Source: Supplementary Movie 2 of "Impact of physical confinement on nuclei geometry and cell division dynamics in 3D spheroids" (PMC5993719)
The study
The authors grow human HCT116 colorectal cancer cells as multicellular spheroids, either free in suspension or confined in 1% low-melting point agarose, and use 3D light-sheet microscopy to measure the shape and orientation of nuclei, the orientation of the division axis and the timing of mitosis.

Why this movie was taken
It illustrates the live imaging used to follow single mitotic cells and measure division orientation. The cells express histone H2B-mCherry, which labels chromatin (shown in grey). The two panels show the same field with one dividing cell; neighbouring nuclei are also visible. Left: mCherry fluorescence. Right: the same signal, where a red surface, when present, is a segmentation made with Imaris software. The caption does not state the growth condition; the text cites the movie before introducing confinement, so it is probably a spheroid in suspension. Stacks were taken with 1 µm steps every 4 min. The printed clock runs from 00:00:00 to 00:48:00, read as h:min:s. Scale bar 10 µm.

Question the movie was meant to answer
How do the shape, arrangement and orientation of the chromatin in one mitotic cell change over time inside a living spheroid, and how well can they be resolved?

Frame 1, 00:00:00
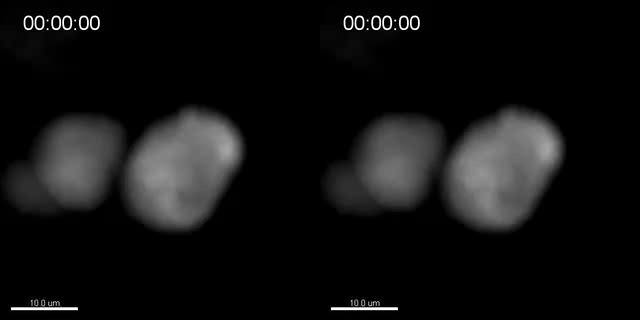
These are human colorectal cancer cells packed in a spheroid, and the H2B-mCherry built into their nucleosomes makes chromatin the only visible part. Membranes, spindle and cell-cell contacts are present but unlabelled. In a dividing cell, condensin and histone modifications compact the replicated DNA, the nuclear envelope breaks down, and spindle microtubules capture kinetochores and align the chromosomes in a plate. Once every kinetochore is attached, the checkpoint releases the anaphase-promoting complex, cohesin is cleaved and sister chromatids separate. The chromatin therefore reports both mitotic timing and, through the tilt of the plate and the line between the separating sets, the division axis. The experiment asks whether this can be followed in 3D among neighbours, sampled every 4 min.

The largest nucleus, probably the cell about to divide, has not yet formed separate chromosomes or a plate. Its chromatin still fills a smooth-edged, slightly elongated volume nearly 20 µm long, which suggests an intact envelope. Brighter patches and dimmer areas, possibly nucleoli, fit late G2 or early prophase, although blur could hide fine condensation. It is larger and brighter than its neighbour, consistent with replicated DNA, but depth and optical sectioning could also contribute. No segmented surface marks it yet.

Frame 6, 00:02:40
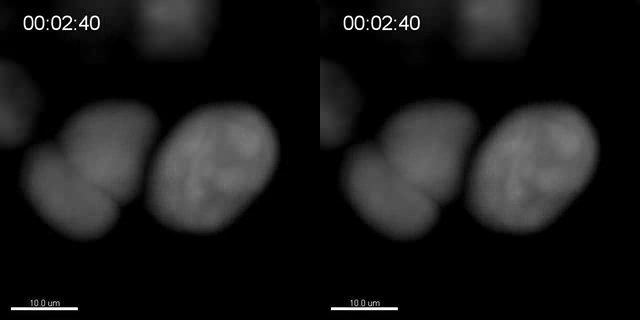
The large nucleus is still enclosed and has not entered prometaphase: its chromatin keeps a smooth oval outline about 20 µm long, with no free chromosomes or plate, which again suggests an intact envelope. Inside it, H2B-mCherry now shows brighter patches and strands around dimmer pockets, probably nucleoli, while the neighbouring nuclei stay nearly uniform. That contrast within one stack fits early prophase, when condensin begins compacting replicated DNA, but a late G2 nucleus seen in sharper focus could look similar.

The change arrives in a single step, as a new stack replaces the last, so its speed cannot be read. The neighbours shift too, one dim nucleus becomes a full oval and others enter view, so the spheroid probably drifted or turned, exposing another depth. The lost bump and bright edge patch therefore need not mean remodelling. The nucleus and its nearest neighbour dimmed together, leaving the nucleus only about 15–20% brighter, as before. That margin is too small to count as strong evidence for replicated DNA.

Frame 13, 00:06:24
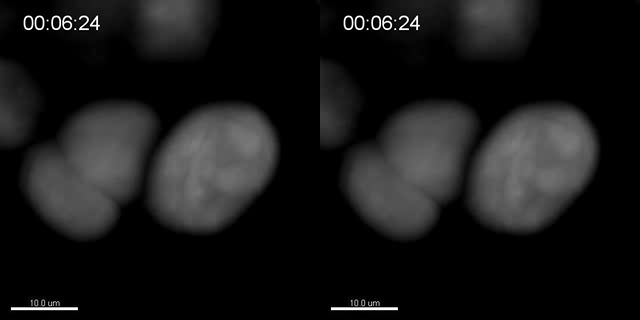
The large nucleus shows no measurable progress toward division. Its H2B-mCherry chromatin keeps the same smooth oval outline, the same brighter strands and the same dim pockets, with no free chromosomes or plate, so late G2 or early prophase remains the best reading and the envelope is probably still intact. The neighbouring nuclei hold their shapes and contacts equally well.

This stillness is weak evidence that the chromatin paused. Even the fine internal pattern stays in register, although chromatin in living nuclei normally jostles over minutes. Because stacks were taken only every 4 min while the clock advances in 32 s steps, one stack is probably being displayed repeatedly. Condensin could therefore be compacting the chromosomes, and cyclin B–Cdk1 activity rising, without either being sampled here. Only a new stack can separate slow prophase condensation from a G2 nucleus that simply has textured chromatin.

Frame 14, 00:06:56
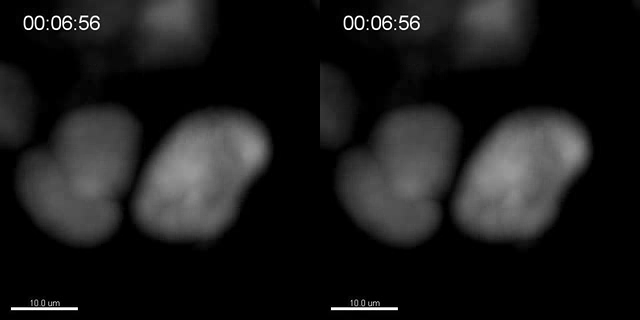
The large nucleus still has not broken down into free chromosomes: its H2B-mCherry chromatin stays in one smooth-edged body, so the envelope is probably intact and the cell remains in late G2 or early prophase. A new stack has replaced the repeated one, as suspected, and it does not show clear progress in condensation. The fine strands have blurred rather than sharpened into threads, which weakens the case for prophase.

The nucleus now looks narrower, with a shallow dent on its flank and brighter chromatin in its middle and at its far end. In other cells, microtubules and dynein dent the envelope before it breaks down, and pressure from unlabelled neighbours could do the same. But the adjacent nuclei changed outline and position too, and a bump and bright edge patch resembling those at the start have returned, so a change in depth or tilt is at least as likely. The nucleus brightened more than its neighbours, which could reflect compaction but does not prove it.

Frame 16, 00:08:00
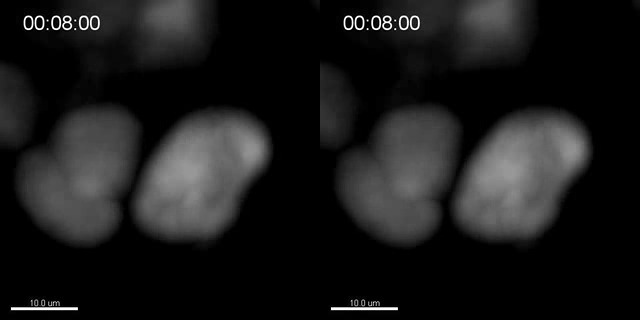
The large nucleus did not visibly change: its H2B-mCherry chromatin remains one smooth-edged body with the same flank dent, bright far end and blurred interior, and no chromosomes have come free. It is therefore still best read as late G2 or early prophase, probably with its envelope intact.

The neighbouring nuclei are just as fixed, down to their faint internal shading, so this is most likely the same stack shown again. The persistence of the dent and bright end is thus not a second observation of them, and cannot show whether they are real features of the nucleus or the result of depth and tilt. About a minute is also short for prophase, which in cultured human cells usually takes roughly ten minutes or more, so even true sampling might show little condensation here.

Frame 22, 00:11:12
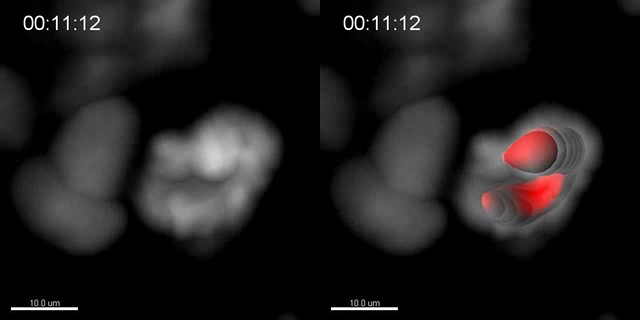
The cell has entered mitosis, most likely reaching early prometaphase. Its H2B-mCherry chromatin has gone from a smooth body to a brighter, lumpy mass with an uneven edge and bright arms around a dim cleft. Condensin has probably compacted the chromosomes and the envelope has probably broken down, though late prophase is not excluded without an envelope marker. The neighbouring nuclei shift slightly but stay smooth and dim, so depth or tilt cannot explain this.

In other human cells, early prometaphase chromosomes often form a ring around the growing spindle, and the cleft may be such a space. The first segmented surface has two pieces, but these are probably the densest chromatin, not separated sisters: chromatin still links the arms, and no plate has formed.

The change arrives in one new stack, so the transition took at most about one 4-min sampling interval. The blurred strands in the previous stack should not have weakened the case for prophase.

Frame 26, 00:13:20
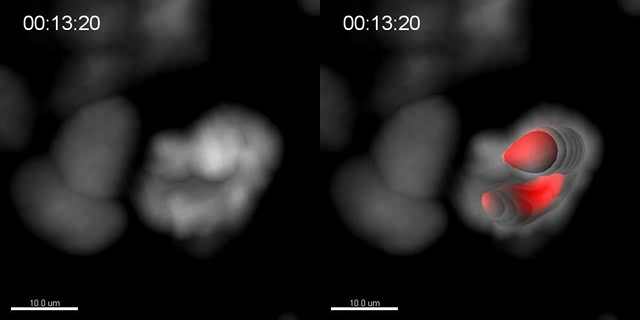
The mitotic cell shows no further progress: its H2B-mCherry chromatin keeps the same lumpy mass, dim cleft and linked bright arms, and the two segmented pieces are unchanged. Early prometaphase remains the best reading, with no plate formed and no sisters separated.

This stillness almost certainly reflects the same stack shown again, not a stalled spindle. In other human cells, prometaphase chromosomes move by micrometres within a minute as dynein and kinesins act on captured kinetochores, so two minutes of true sampling should have rearranged these arms. The neighbouring interphase nuclei are equally fixed.

Kinetochore capture and congression are therefore probably under way unseen, while unattached kinetochores keep the checkpoint active and cohesin intact. The cleft's persistence adds no support for a chromosome ring around the spindle, and without a plate the chromatin does not yet give a reliable division axis.

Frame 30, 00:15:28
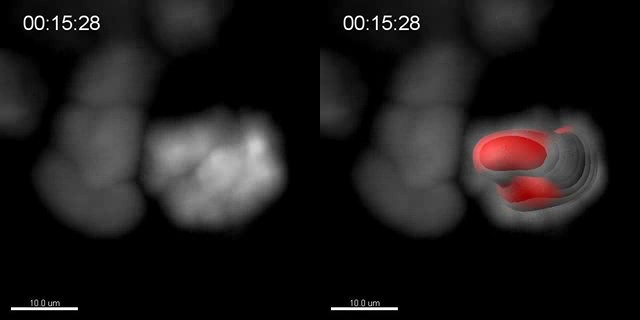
The cell is still in prometaphase, with its chromosomes rearranged but not yet aligned. H2B-mCherry chromatin has closed into a rounder mass of bright lumps. The broad cleft is gone, leaving a narrow oblique groove beside a bright band, while the mass still spans roughly 20 µm and has not narrowed into a plate. Microtubule capture and motor forces are probably moving chromosomes around the growing spindle, with unattached kinetochores still keeping the checkpoint on.

The segmented surface now appears to curve around the side away from the neighbouring nuclei, joining the upper and lower lobes into a horseshoe. This strengthens the view that the earlier pieces were not separated sisters, and modestly supports a chromosome ring around the spindle, though the surface smooths away individual chromosomes.

The neighbours also changed outline and overlap, so some rotation or depth shift contributes. The abrupt update supports repeated stacks: the chromosomes were probably moving between samples.

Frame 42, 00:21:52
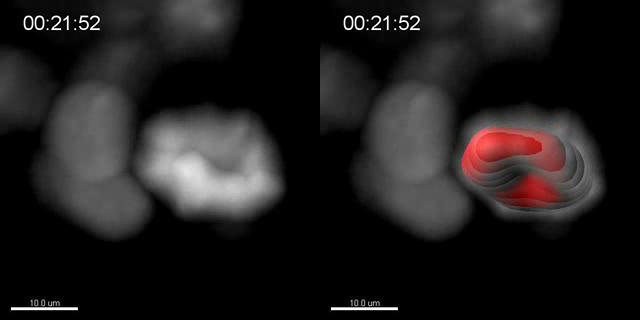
The cell remains in prometaphase, but its chromosomes are becoming more ordered. Their H2B-mCherry chromatin has gone from scattered lumps to a bright curved band along one side, continuing as a fainter rim around a dim centre. The mass still spans about 20 µm but is somewhat shallower, and no sister sets have separated. This is the clearest support so far for a chromosome ring, which in other human cells surrounds the growing spindle before chromosomes congress. The segmented surface agrees, with its upper and lower lobes now apparently linked at both ends.

If this is a tilted ring, the spindle probably passes through its centre, steeply toward the viewer, but without labelled poles that axis is a guess. The neighbouring nuclei also shift, so a changed view may help expose the hollow.

The rearrangement arrives in one step after minutes of stillness, again a new stack. At least 10 min after condensation appeared, the checkpoint is probably still holding anaphase back.

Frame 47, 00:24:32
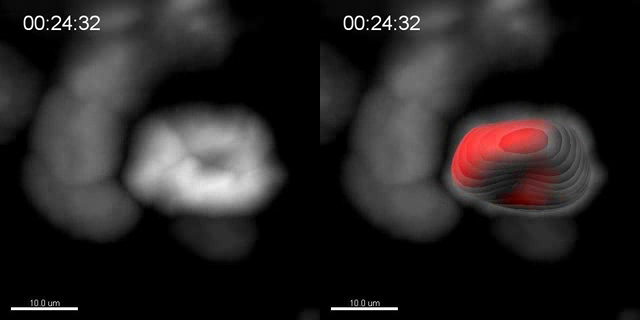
The cell's chromosomes have organised into a nearly complete ring, and no sisters have separated. H2B-mCherry chromatin that was a bright band with a fainter rim is now more even all round, enclosing a small dim centre about 5 µm across, and its lumpy edge is smoother. In other human cells, chromosomes gather around the spindle's microtubule bundle with their arms pointing outward, so this pattern strengthens the ring reading and a spindle axis steeply toward the viewer. The small point at the far end may be an arm or a chromosome still congressing.

This could be late prometaphase or already a metaphase plate seen along the spindle. My earlier use of the mass not narrowing as evidence against a plate was therefore too strong, because a face-on plate stays broad.

The segmented surface has also become a fuller dome, probably bridging the hollow. The neighbouring nuclei shifted and a dim one appeared below, so the new stack's depth or tilt contributes too.

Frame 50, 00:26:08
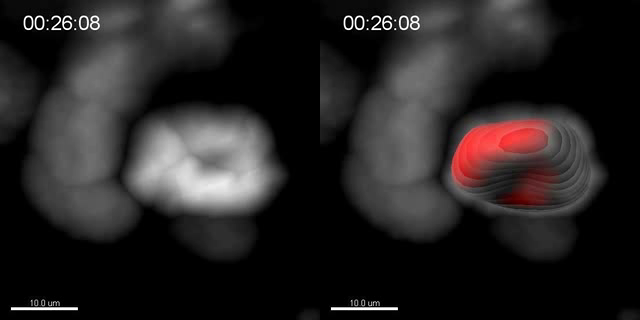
The mitotic cell shows no progress over these 96 s: its H2B-mCherry ring keeps the same dim centre, lumpy rim and small point at the far end, and no sister chromatids have separated. Late prometaphase and a metaphase plate seen along the spindle both remain possible.

The neighbouring interphase nuclei and segmented surface are equally fixed, so this is most likely the same stack shown again. In other human cells, attached chromosomes oscillate by about a micrometre within a minute or two as kinetochore microtubules grow and shrink, so the stillness says nothing about how firmly these chromosomes are held. Attachment and error correction are probably continuing unseen.

The surface's terraces probably follow the 1 µm optical sections. Their number suggests chromatin several micrometres deep, which would fit a tilted or still-loose ring better than a thin, face-on plate, but axial blur also thickens the surface, so this only slightly favours prometaphase.

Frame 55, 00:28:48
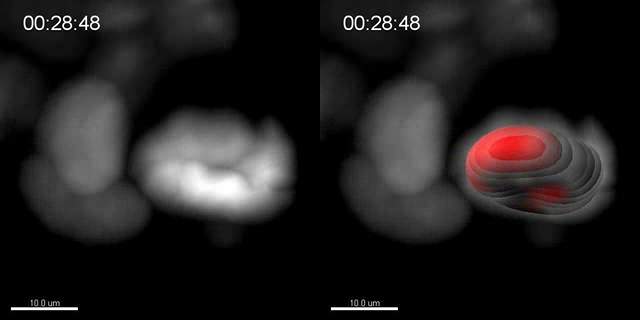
The mitotic cell's chromosomes have rearranged again without separating into sister sets. The H2B-mCherry ring has largely lost its hollow: a curved, dim groove now separates a very bright band from a fainter opposite lobe. In other human cells, chromosomes enter the spindle interior as the ring becomes a plate, so the hollow may be filling during congression. The bright band could instead be part of a tilted ring with more chromatin stacked along the line of sight. The neighbouring nuclei changed too, one now standing out as a distinct oval, so depth or tilt contributes.

At the far end, the small point has given way to a larger prong set off by a notch, outside the segmented surface. It may be chromosome arms or a chromosome not yet aligned, which modestly favours late prometaphase over a finished plate. The mass remains broad, and the checkpoint is probably still restraining anaphase at least 17 min after condensation appeared. The rearrangement arrives in one new stack, so its true speed is unresolved.

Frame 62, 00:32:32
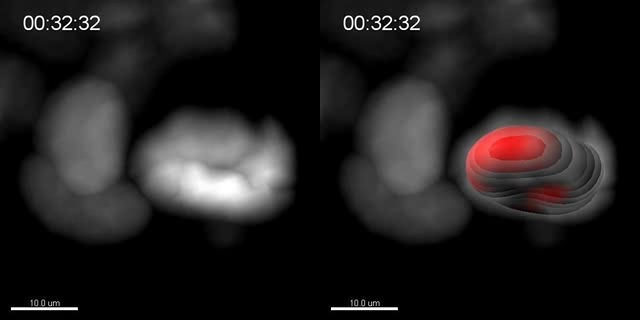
The mitotic cell shows no progress over these 224 s: its H2B-mCherry chromatin keeps the same bright band, curved groove, fainter lobe and notched prong, and no sister sets have separated. Late prometaphase with congression still under way, or a tilted plate nearing completion, both remain possible.

The interphase neighbours and segmented surface are equally fixed, and the hold matches about one 4-min sampling interval, as did the earlier ones, so this is almost certainly one stack shown throughout. The prong's persistence therefore does not show that a chromosome is stuck away from the plate, because a chromosome that captured microtubules in this time could have joined it unseen.

The chromatin also cannot show that the checkpoint held anaphase back over these minutes. In other human cells, cohesin cleavage and the first separation of sisters take only a minute or two, so anaphase could begin entirely between stacks and first appear as two already separated sets.

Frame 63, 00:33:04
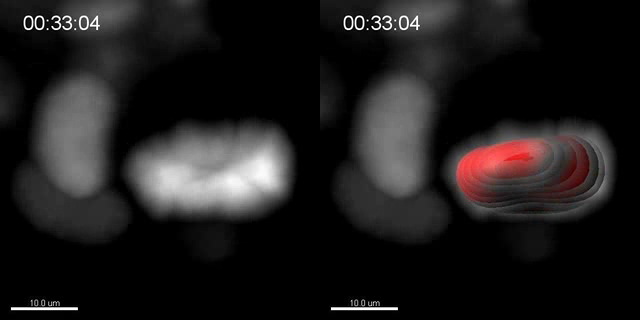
The mitotic cell's chromosomes have drawn into a more compact, bar-like mass, and no sister sets have separated. The faint outer edge of the H2B-mCherry chromatin now spans about 14 µm across its short direction instead of 16–17 µm, although the bright core narrows only from about 11 to 10 µm, and its length grows slightly. The notched prong is gone, and bright chromatin runs more evenly between the ends, broken only by a shallow oblique groove. Chromosomes are probably being gathered toward the spindle equator, with the prong's chromatin perhaps joining the plate. The segmented surface, still one continuous body, has flattened in the same direction.

A ring or plate turning toward edge-on would look similar, since astral microtubules pulling at the cortex can rotate the spindle in other cells. The nearest interphase nucleus also narrowed and shifted, so changed tilt contributes. Late prometaphase and a metaphase plate both remain possible: the bar is thick, but its roughly two-to-one proportions resemble edge-on plates in another spheroid from this study. If it is an oblique ring or plate, the division axis leans less steeply toward the viewer than I guessed earlier. This is again one new stack, so the pace is unresolved.

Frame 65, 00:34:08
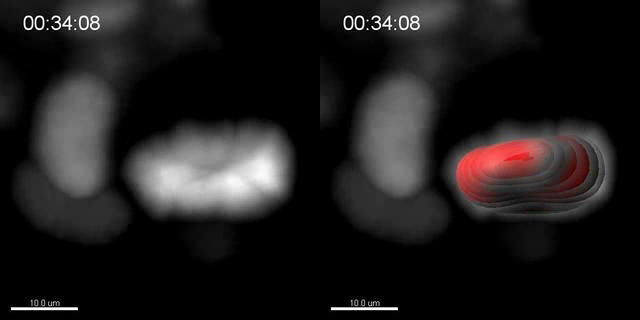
The mitotic cell shows no progress over these 64 s: its H2B-mCherry chromatin keeps the same bar-like mass and oblique groove, and no sister sets have separated. The interphase neighbours and segmented surface are equally fixed, so this is most likely the same stack shown again, and it cannot say whether the checkpoint is still active or has just been satisfied.

The size of the mass is informative, though less decisive than it looks. It measures about 25 by 14 µm to its faint edge but 21 by 10 µm at half brightness, whereas edge-on plates in another HCT116 spheroid from this study are about 12–14 µm long and 5–6 µm thick. That excess could mean chromosomes still spread in late prometaphase. But the interphase neighbours here also look large, and the bar has nearly the same proportions as those plates, so rendering scale or blur may explain part of it. If the bar is a ring or plate seen from the side, the division axis projects roughly across its length. That remains provisional, because in other tissues spindles can turn until anaphase (PMC4958339).

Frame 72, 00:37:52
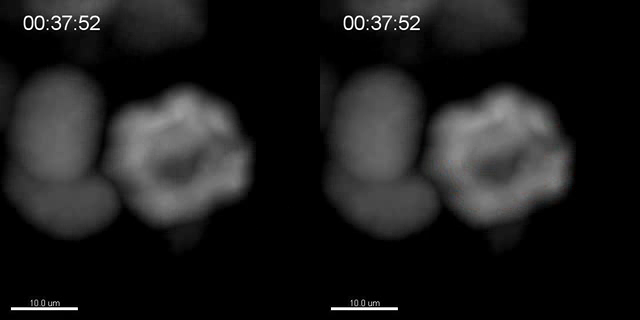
The mitotic cell's chromosomes now form an open rosette, with H2B-mCherry chromatin of about 22 by 21 µm enclosing a clear dim hollow. In other human cells, chromosomes first encircle the growing spindle and then its equator, and the space inside fills as sister kinetochores become bi-oriented (PMC5832872). The spindle therefore probably points steeply toward the viewer, and the hollow favours a late prometaphase ring, though an incompletely filled metaphase plate is possible.

The rosette is about as wide as the previous bar was long, so the bar was probably this ring seen nearly from the side. Its length still marked the direction across the division axis in that stack, but I overread its narrowing as chromosomes gathering. Going from bar to open ring needs a large turn within one sampling interval. In another spheroid from this study, a ring changed to an edge-on bar between stacks while its neighbours kept their places, so the spindle can turn by itself. Here the neighbours also changed outline and overlap, so part of the turn may belong to the tissue or the view.

The chromatin is dimmer, which fits less of it stacked along the line of sight rather than decondensation. The nearest neighbour also dimmed, though less, while another brightened, so depth contributes. That fading may explain the lost segmented surface. No sister separation is visible, but sets stacked along the viewing direction could hide early anaphase. The switch comes in one new stack.

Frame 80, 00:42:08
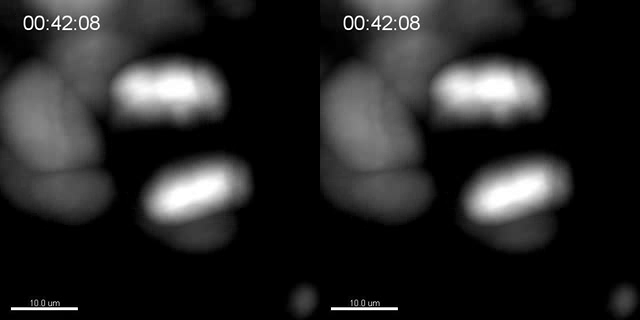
The cell has passed the metaphase-to-anaphase transition: its sister chromatids now lie in two separate H2B-mCherry plates, with no chromatin bridge visible between them. The anaphase-promoting complex has therefore almost certainly triggered cohesin cleavage. Shortening kinetochore microtubules and an elongating spindle have probably pulled the sets apart. Their centres lie about 16 µm apart, which fits late anaphase, though cytokinesis cannot be judged without a membrane marker.

The division axis can now be read directly. Because the separation is already wide for human anaphase and both plates look edge-on, the axis probably lies close to the viewing plane. That conflicts with the steep axis I inferred from the rosette, yet in the view it lies within about 10° of the direction across the earlier bar. The neighbouring nuclei shifted but kept their general arrangement, so either the spindle turned again or I misread the rosette. In fly wing epithelium, spindle angle does not reliably predict division until anaphase (PMC4958339). The plates tilt about 20° from each other.

The brighter chromatin fits edge-on plates and perhaps anaphase compaction. Separation appears in one new stack, so by the clock it happened roughly 27–31 min after the first condensed stack.

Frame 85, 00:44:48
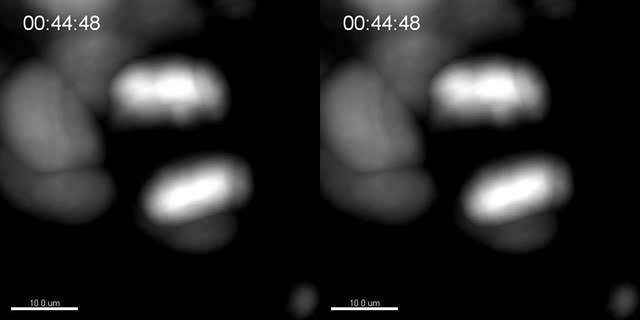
The dividing cell shows no further progress over these 160 s: its two H2B-mCherry chromatid sets keep the same spacing, relative tilt and brightness, and neither has begun to round up or fade as a decondensing telophase nucleus would. Late anaphase remains the best reading.

The interphase neighbours are equally fixed, so this is most likely the same stack shown again, not a stalled spindle. In other human cells, anaphase sets separate by roughly a micrometre or more per minute and the cleavage furrow closes within several minutes. Spindle elongation, furrowing and the first rebuilding of the nuclear envelope could therefore be under way unsampled.

The unchanged tilt between the sets is not a second measurement of it, so it cannot show whether the daughters are turning independently. The division-axis reading likewise still rests on one stack, and its closeness to the viewing plane is inferred from the wide separation, not measured in depth.

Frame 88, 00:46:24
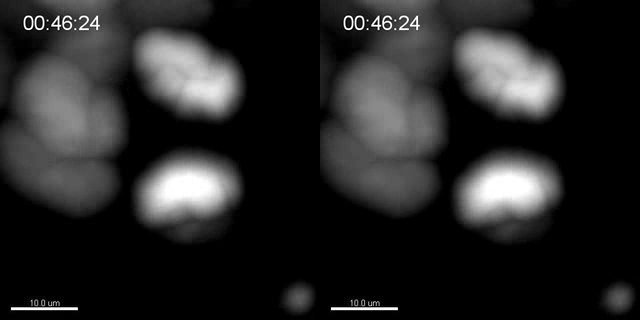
The daughter chromatid sets have moved farther apart, and the cell is probably passing from late anaphase into telophase. Their H2B-mCherry centres now lie about 17–18 µm apart instead of 16 µm, with no visible bridge, consistent with continued spindle elongation or the daughters moving apart.

Both sets look thicker and less plate-like, about 8 µm deep instead of 6–7 µm. The upper one is lobed, and the lower one has a notch on its poleward side. In other human cells, chromatids curve around the spindle pole and the fusing mass often keeps such a dent, though an overlapping dim nucleus complicates this one. The upper set faded while its sister stayed bright; because sisters normally decondense together, tilt or depth is a likelier cause than decondensation alone.

The division axis turned by about 15° in the view, roughly matching the lower set's turn of about 10°, and the neighbours shifted too, so some rotation may be shared. The upper set turned by about 30°, suggesting partly independent reorientation. This is one new stack, so its pace is unresolved, and cytokinesis and envelope reassembly remain unlabelled.

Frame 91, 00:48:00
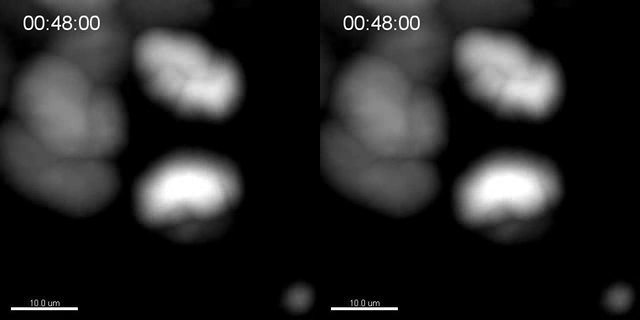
The daughter chromatid sets show no further progress over these 96 s: both keep their spacing, tilt and outline, including the upper set's lobes and the lower set's notch. The interphase neighbours are equally fixed, so this is most likely the same stack shown again, and late anaphase to early telophase remains the best reading. Envelope reassembly, furrow closure and early decondensation are probably under way unsampled. The lower set is displayed at saturation, which would hide modest decondensation there and makes the sisters' unequal brightness a poor guide to how far each has advanced.

The movie ends before either daughter regains a smooth, dim interphase nucleus, so it does not time mitotic exit. It does resolve the order from condensation through ring-like chromosomes to two sister sets. The division axis is clear in the view only after separation, and its conflict with the ring's apparent axis remains open, because spindle rotation between stacks cannot be told from a misread ring.

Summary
In this HCT116 cell, condensin compacts replicated DNA, spindle microtubules gather the chromosomes, and cohesin cleavage then frees the sister chromatids. H2B-mCherry shows only the chromatin, so the envelope, spindle and membrane are inferred. From 00:00:00 to 00:08:00 the chromatin filled a smooth nucleus, probably in late G2 or early prophase. By 00:11:12 it was a lumpy, condensed mass, most likely in early prometaphase. It formed a hollow ring around 00:24:32–00:26:08, a broad bar at 00:33:04–00:34:08 and an open rosette at 00:37:52, all consistent with congression or a ring or plate seen at changing tilt. By 00:42:08 the sisters lay in two sets about 16 µm apart, and by 00:46:24 about 17–18 µm. The movie ends in late anaphase or early telophase. Allowing for sampling at both ends, condensation to separation took about 27–35 min by the printed clock, or 24–32 min if stacks were exactly 4 min apart. The movie holds only 12 distinct stacks, each repeated, so still intervals say nothing about pausing.

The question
The movie answers this partly. It clearly resolves the order of shapes: smooth nucleus (00:00:00), condensed mass (00:11:12), ring (00:26:08), bar (00:34:08), rosette (00:37:52) and two sister sets (00:42:08–00:48:00). The dividing chromatin is easily told from its neighbours, but individual chromosomes are not resolved. Orientation is clear in the view only after separation. Before that, the bar and rosette suggest conflicting axes, and neighbours shift too, so spindle rotation cannot be fully separated from tissue motion or misreading. The segmentation covers six stacks from 00:11:12 to 00:37:20 and bridges hollows. It is absent for the rosette and for the bright sister sets, so dimness alone does not explain its loss, and it never marks the division axis. Four-minute sampling misses the onset of anaphase.

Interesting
First, the direction across the bar at 00:34:08 lay within about 10° of the final division axis in the view, although the rosette at 00:37:52 suggested a steep one. Bar length and rosette width agree, at about 21 µm, so they are probably one ring seen from the side and then face-on. The spindle may have turned away and back. In the study's Movie 4 (suspension), a ring became an edge-on bar between stacks beside steady neighbours. Confidence is moderate for a turn, low for its cause. Labelled centrosomes, 30 s stacks and neighbour-based drift correction would test this.

Second, the bar is about 21 by 10 µm at half brightness, against 12–14 by 5–6 µm for edge-on plates in Movie 4. Extra DNA is possible, but neighbouring nuclei here also look larger than the roughly 10 µm nuclei there, so display scale and blur probably explain part of it. Confidence is low. Integrated H2B signal against neighbours, bead calibration and chromosome counts would help.

Third, the hollow persists until the last stack before separation. In HeLa cells the ring fills as chromosomes bi-orient (PMC5832872), so filling and anaphase onset may both have fallen between stacks. The study contrasts a filled plate in suspension with a hollow ring in a confined spheroid, but a hollow ring also appears in the suspended spheroid of Movie 4, so this shape does not reveal the growth condition. Kinetochore markers and faster stacks would show whether anaphase began from an open ring.

Fourth, the sisters differ in brightness and tilt from 00:46:24. The tilt difference, now about 40°, is fairly secure and may reflect independent turning of the daughters. The brightness difference is more likely depth than unequal segregation. Membrane and kinetochore markers, with total signal per daughter, would distinguish these.

